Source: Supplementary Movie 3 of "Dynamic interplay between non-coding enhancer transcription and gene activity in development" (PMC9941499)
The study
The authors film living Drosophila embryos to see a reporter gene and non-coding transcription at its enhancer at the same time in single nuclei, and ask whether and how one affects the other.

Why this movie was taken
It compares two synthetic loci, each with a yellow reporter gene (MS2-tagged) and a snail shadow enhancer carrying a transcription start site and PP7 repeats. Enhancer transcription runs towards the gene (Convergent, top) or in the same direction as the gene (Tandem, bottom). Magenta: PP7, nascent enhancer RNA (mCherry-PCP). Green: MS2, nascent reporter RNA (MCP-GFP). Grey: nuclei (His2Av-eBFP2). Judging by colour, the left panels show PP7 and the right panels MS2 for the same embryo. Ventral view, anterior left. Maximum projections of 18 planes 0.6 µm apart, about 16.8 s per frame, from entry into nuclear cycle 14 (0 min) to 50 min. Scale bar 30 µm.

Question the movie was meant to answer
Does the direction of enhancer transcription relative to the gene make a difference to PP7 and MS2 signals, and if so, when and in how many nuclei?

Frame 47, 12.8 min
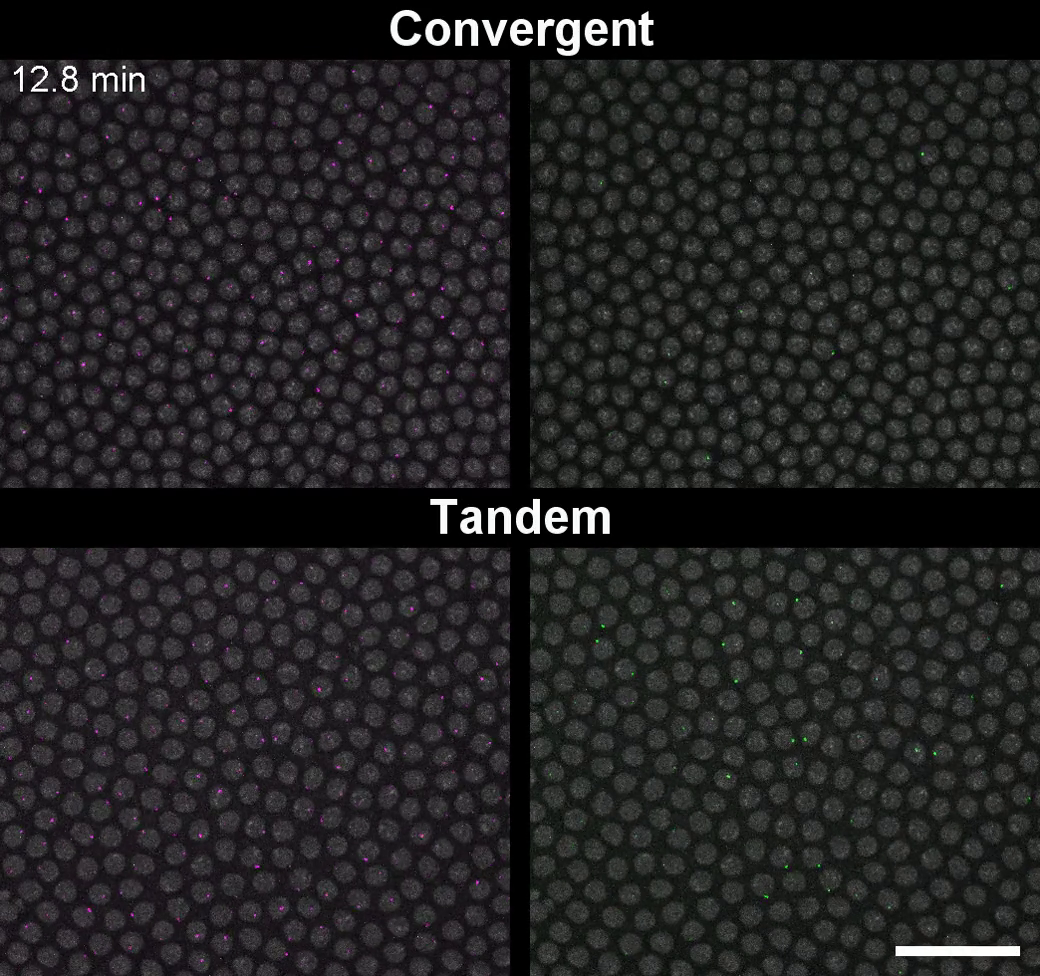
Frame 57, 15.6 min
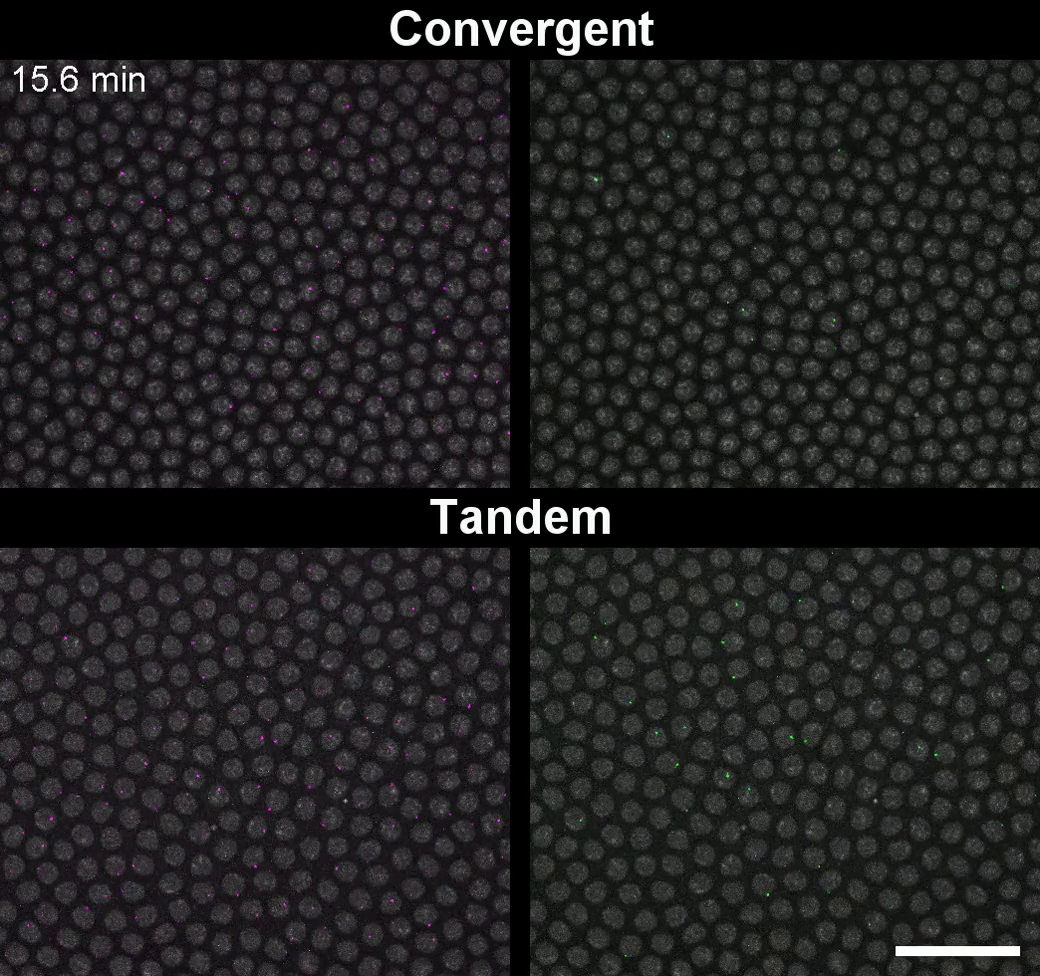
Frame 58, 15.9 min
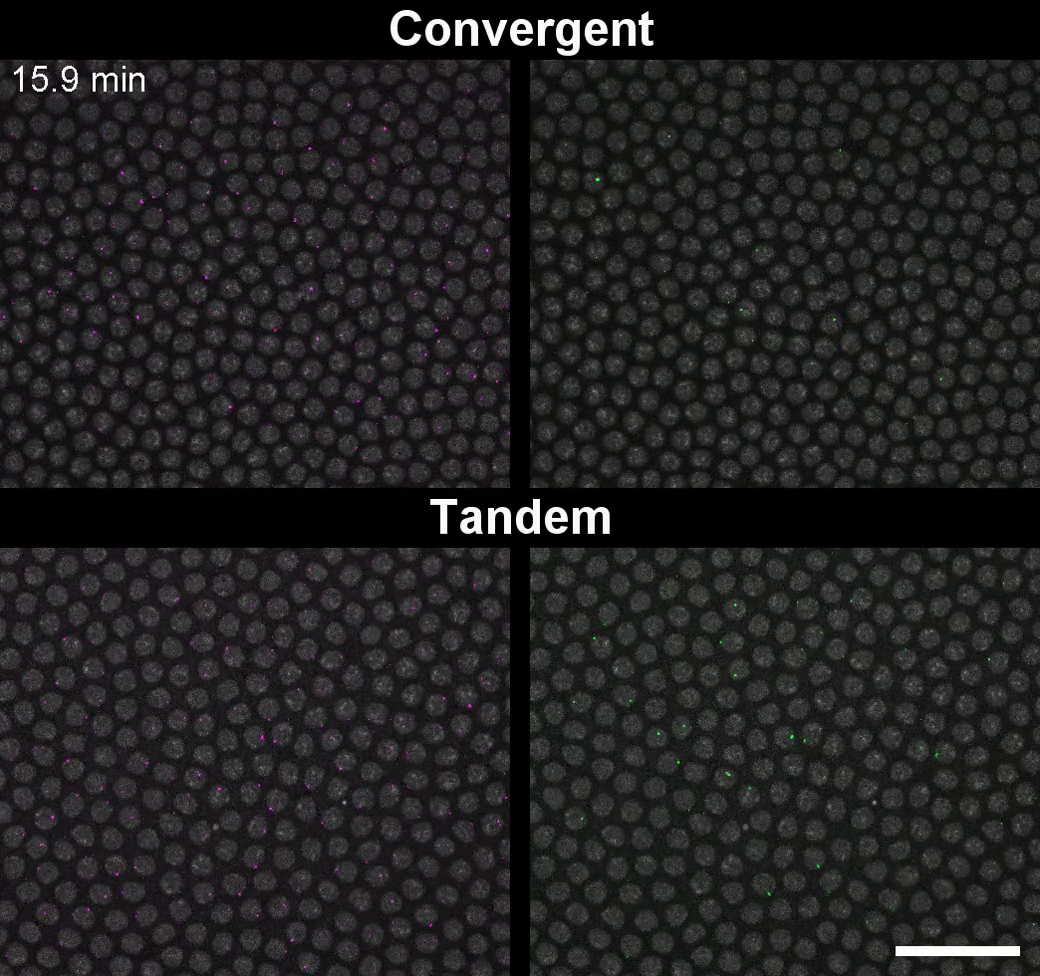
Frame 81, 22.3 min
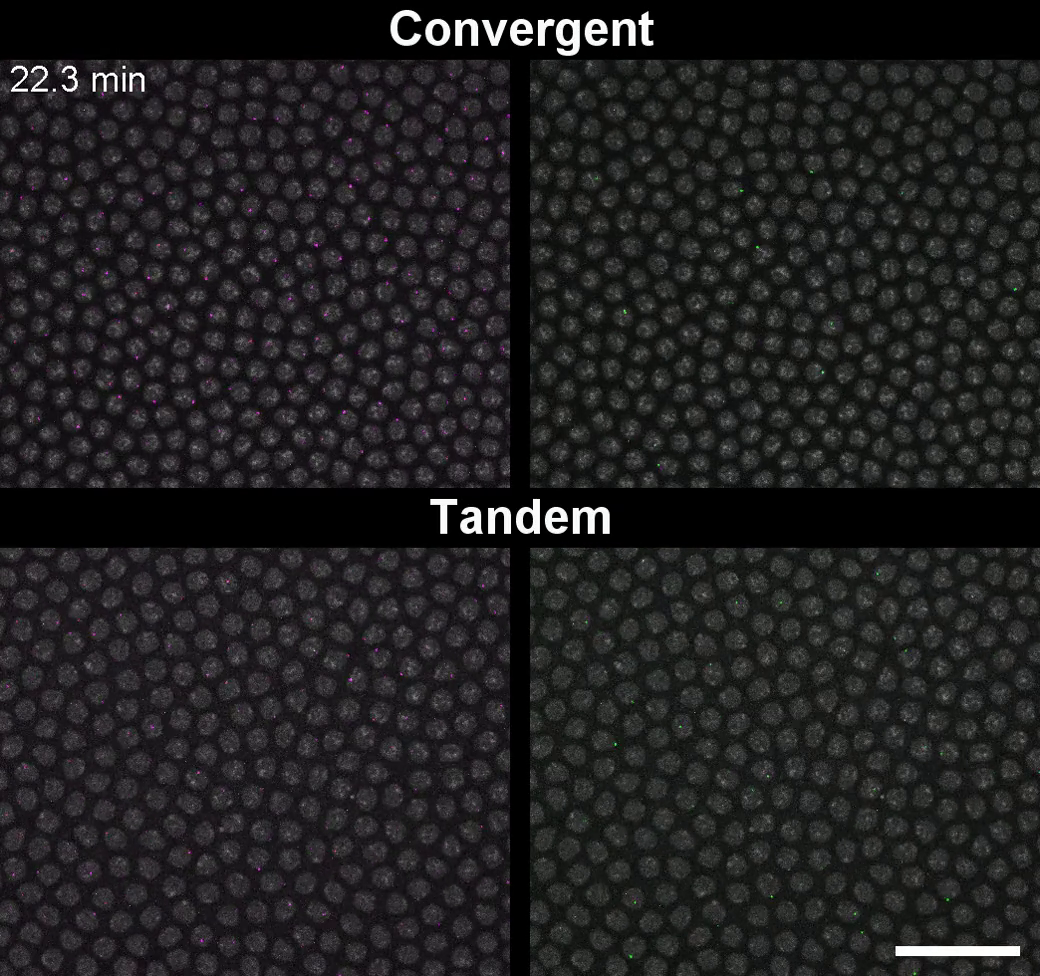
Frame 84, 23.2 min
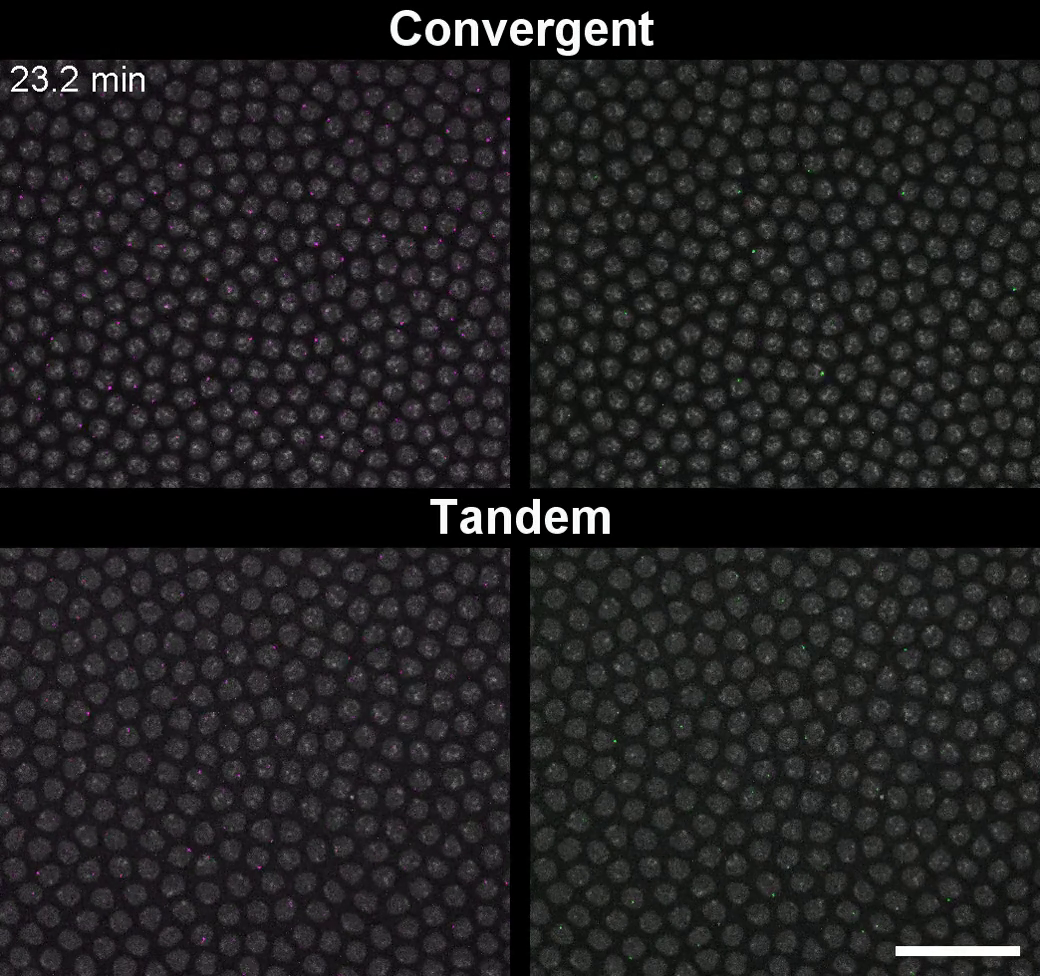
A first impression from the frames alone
Enhancer transcription shuts down far earlier in Tandem than in Convergent. Counts in the notes: Tandem PP7 falls from about 150 nuclei at 8-10 min to about 45 at 22 min, while Convergent stays near 100-110 until about 27 min. Diffuse mCherry-PCP is similar in the two, which argues against bleaching. The background predicts effects on the gene, not that the enhancer's own start site would depend on orientation. Inference: reporter polymerases reading through could suppress a start site lying downstream in the same direction. Alternatively, enhancer polymerases could disturb the activator sites differently in the two orientations, or the embryos could differ in age or depth.

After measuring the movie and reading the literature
Same-direction enhancer transcription starts high, fades faster
In one filmed fly embryo, non-coding transcription at an enhancer pointing the same way as its gene faded about twice as early as in the one embryo with the facing arrangement, but the authors' own three-embryo average shows that it mainly starts higher and then settles at nearly the same level.

What cannot be tested comes first: there is one Tandem embryo in the movies, no per-embryo curves were available, and no construct lacks the yellow promoter in Tandem. Cause is therefore untested.

In Convergent the snail shadow enhancer is transcribed towards the gene; in Tandem the enhancer-PP7 block is inverted and transcribed in the gene's direction. The first reader saw enhancer RNA (PP7) vanish far earlier in Tandem. The pixels agree for these two embryos. PP7 is lower at 20-26 than at 7-11 min in 143 of 181 Tandem nuclei and 112 of 249 Convergent nuclei. Mean signal falls to 0.26 of its early value in Tandem and 0.78 in Convergent. Counts halve at 17.4 and 34.8 min. The gap survives all thresholds, focus is steady and saturation negligible; controls without PP7 or TSS are essentially blank. 'Shuts down' is too strong: 82 of 181 Tandem nuclei still flash. An independent Inward embryo lies between, at 0.60.

The authors' three-embryo mean changes the reading. In Supplementary Fig. 4c Tandem peaks about 1.6 times higher near 8-10 min, falls quickly, meets Convergent at 18-20 min and then differs by about 10% (read by eye). Net of baseline, about 40% and 80% of the peaks remain. Faster relative decay is thus plotted, but as decay from a higher peak; the movie's large late deficit is not in the pooled data. I infer embryo variation, perhaps with display scaling. Against pure display scaling, multiplying Tandem by 1.8 leaves its late mean at 7.8 v 11.0.

Readthrough from yellow is poorly supported. In Tandem, 123 nuclei with no detected early MS2 lose as much PP7 (0.24) as 55 MS2-positive nuclei (0.28). Outward also places its start site downstream of yellow in the same direction, with MS2 output 541% of Inward, yet keeps PP7 at 0.99. Against my reading, 27 Outward nuclei without early MS2 rise (2.63) while 200 with it do not (0.85), although late or edge nuclei could explain that, and pooled Outward PP7 also declines in time. Activator-site damage does not obviously predict the difference, because polymerase crosses the enhancer in both orientations. Snail repression of the distal enhancer is known and predicts decline, not an orientation effect.

The text mentions only a subtle increase in PP7, total 107%; Supplementary Fig. 8 shows MS2 only. What remains is an already plotted, undescribed early surge in Tandem, of unknown cause. Per-embryo Source Data curves, then Tandem without the yellow promoter, would settle it.

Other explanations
(1) Reporter polymerases reading through yellow suppress the downstream start site. The decisive tests (deleting the yellow promoter, adding a terminator) cannot be run here. Against, in Tandem: 123 nuclei with no detected MS2 before 20 min lose as much PP7 (late/early 0.24, 0.20-0.30) as 55 MS2-positive nuclei (0.28, 0.21-0.38); loss does not correlate with MS2 (rho -0.01, p 0.87) and late PP7 is commoner when MS2 is on (0.31 v 0.12). Against, in Outward: the TSS also lies downstream of and in line with yellow, MS2 output is 541% of Inward, 200 of 232 nuclei are MS2-positive early, yet PP7 stays at 0.99. For: geometry permits it; in Outward, 27 MS2-never nuclei rise (2.63, 1.56-6.14) while 200 MS2-positive nuclei do not (0.85, 0.71-1.01), though late-activating or edge nuclei would give the same; pooled Outward PP7 also falls with time in Supplementary Fig. 4d (about 0.37 to 0.175). MS2 below display detection, and TSS distance, remain open. Likelihood 0.07. (2) Polymerases crossing the enhancer disturb activator sites more in Tandem. For: the paper shows self-transcription lowers Dorsal; Outward does not cross the enhancer and persists. Against: Convergent and Inward cross it too in the same relative sense and persist more; Tandem MS2 is higher, not lower, than Convergent. Likelihood 0.1 for the orientation difference. (3) Embryo age or depth alone. For: a single embryo. Against: onsets match, sharpness steady, pooled relative decay is also faster. Likelihood 0.1 as sole cause; probable contributor. (4) Bleaching or lost coat protein. Against: similar diffuse magenta, but on a quantised display floor that could hide a modest loss; laser power calibrated. Likelihood 0.03.

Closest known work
Nearest: PMC9941499 (source; opened). It plots the same measurement from three embryos in Fig. 3c and Supplementary Fig. 4c; left as new are only the per-nucleus and Outward comparisons and a worded description of the decay. PMC12402238 (opened at passages): Snail protein represses snail in nc14, and its distal shadow enhancer; same enhancer and a timed decline, but no enhancer transcription or orientation. PMC10379149 (opened at passages): readthrough transcription disables Drosophila boundaries and enhancers and a polyadenylation site rescues; similar mechanism to rival 1, but another locus, no live imaging, and boundaries rather than an enhancer start site. PMC8972054 (opened at passages): closely spaced tandem human genes; avoidance of interference is not the main force there. PMC8754644 and PMC10629816 (abstract openings only): live imaging of core promoters and the snail distal enhancer, no tandem enhancer transcription seen in the openings. PMC9687063 could not be opened.

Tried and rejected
Saturation, focus and threshold choice do not create the effect, and Tandem loss is similar in every quarter of the field. Gain corrections of 1.3-1.8 narrow but do not close the gap, which counts against a pure display artefact. Per-nucleus suppression by MS2 was not found in Tandem; the opposite-looking split in Outward (27 v 200 nuclei) is reported as going against my reading. Inward and Outward tracking, missing in a check, was run; Inward falls more (0.60) than its spot counts suggested (0.76). Weak-TSS spots in Movie 1 also fade from 38 at 8 min to 26-27 at 20-24 min, so a dim locus can lose spots in thresholded counts.

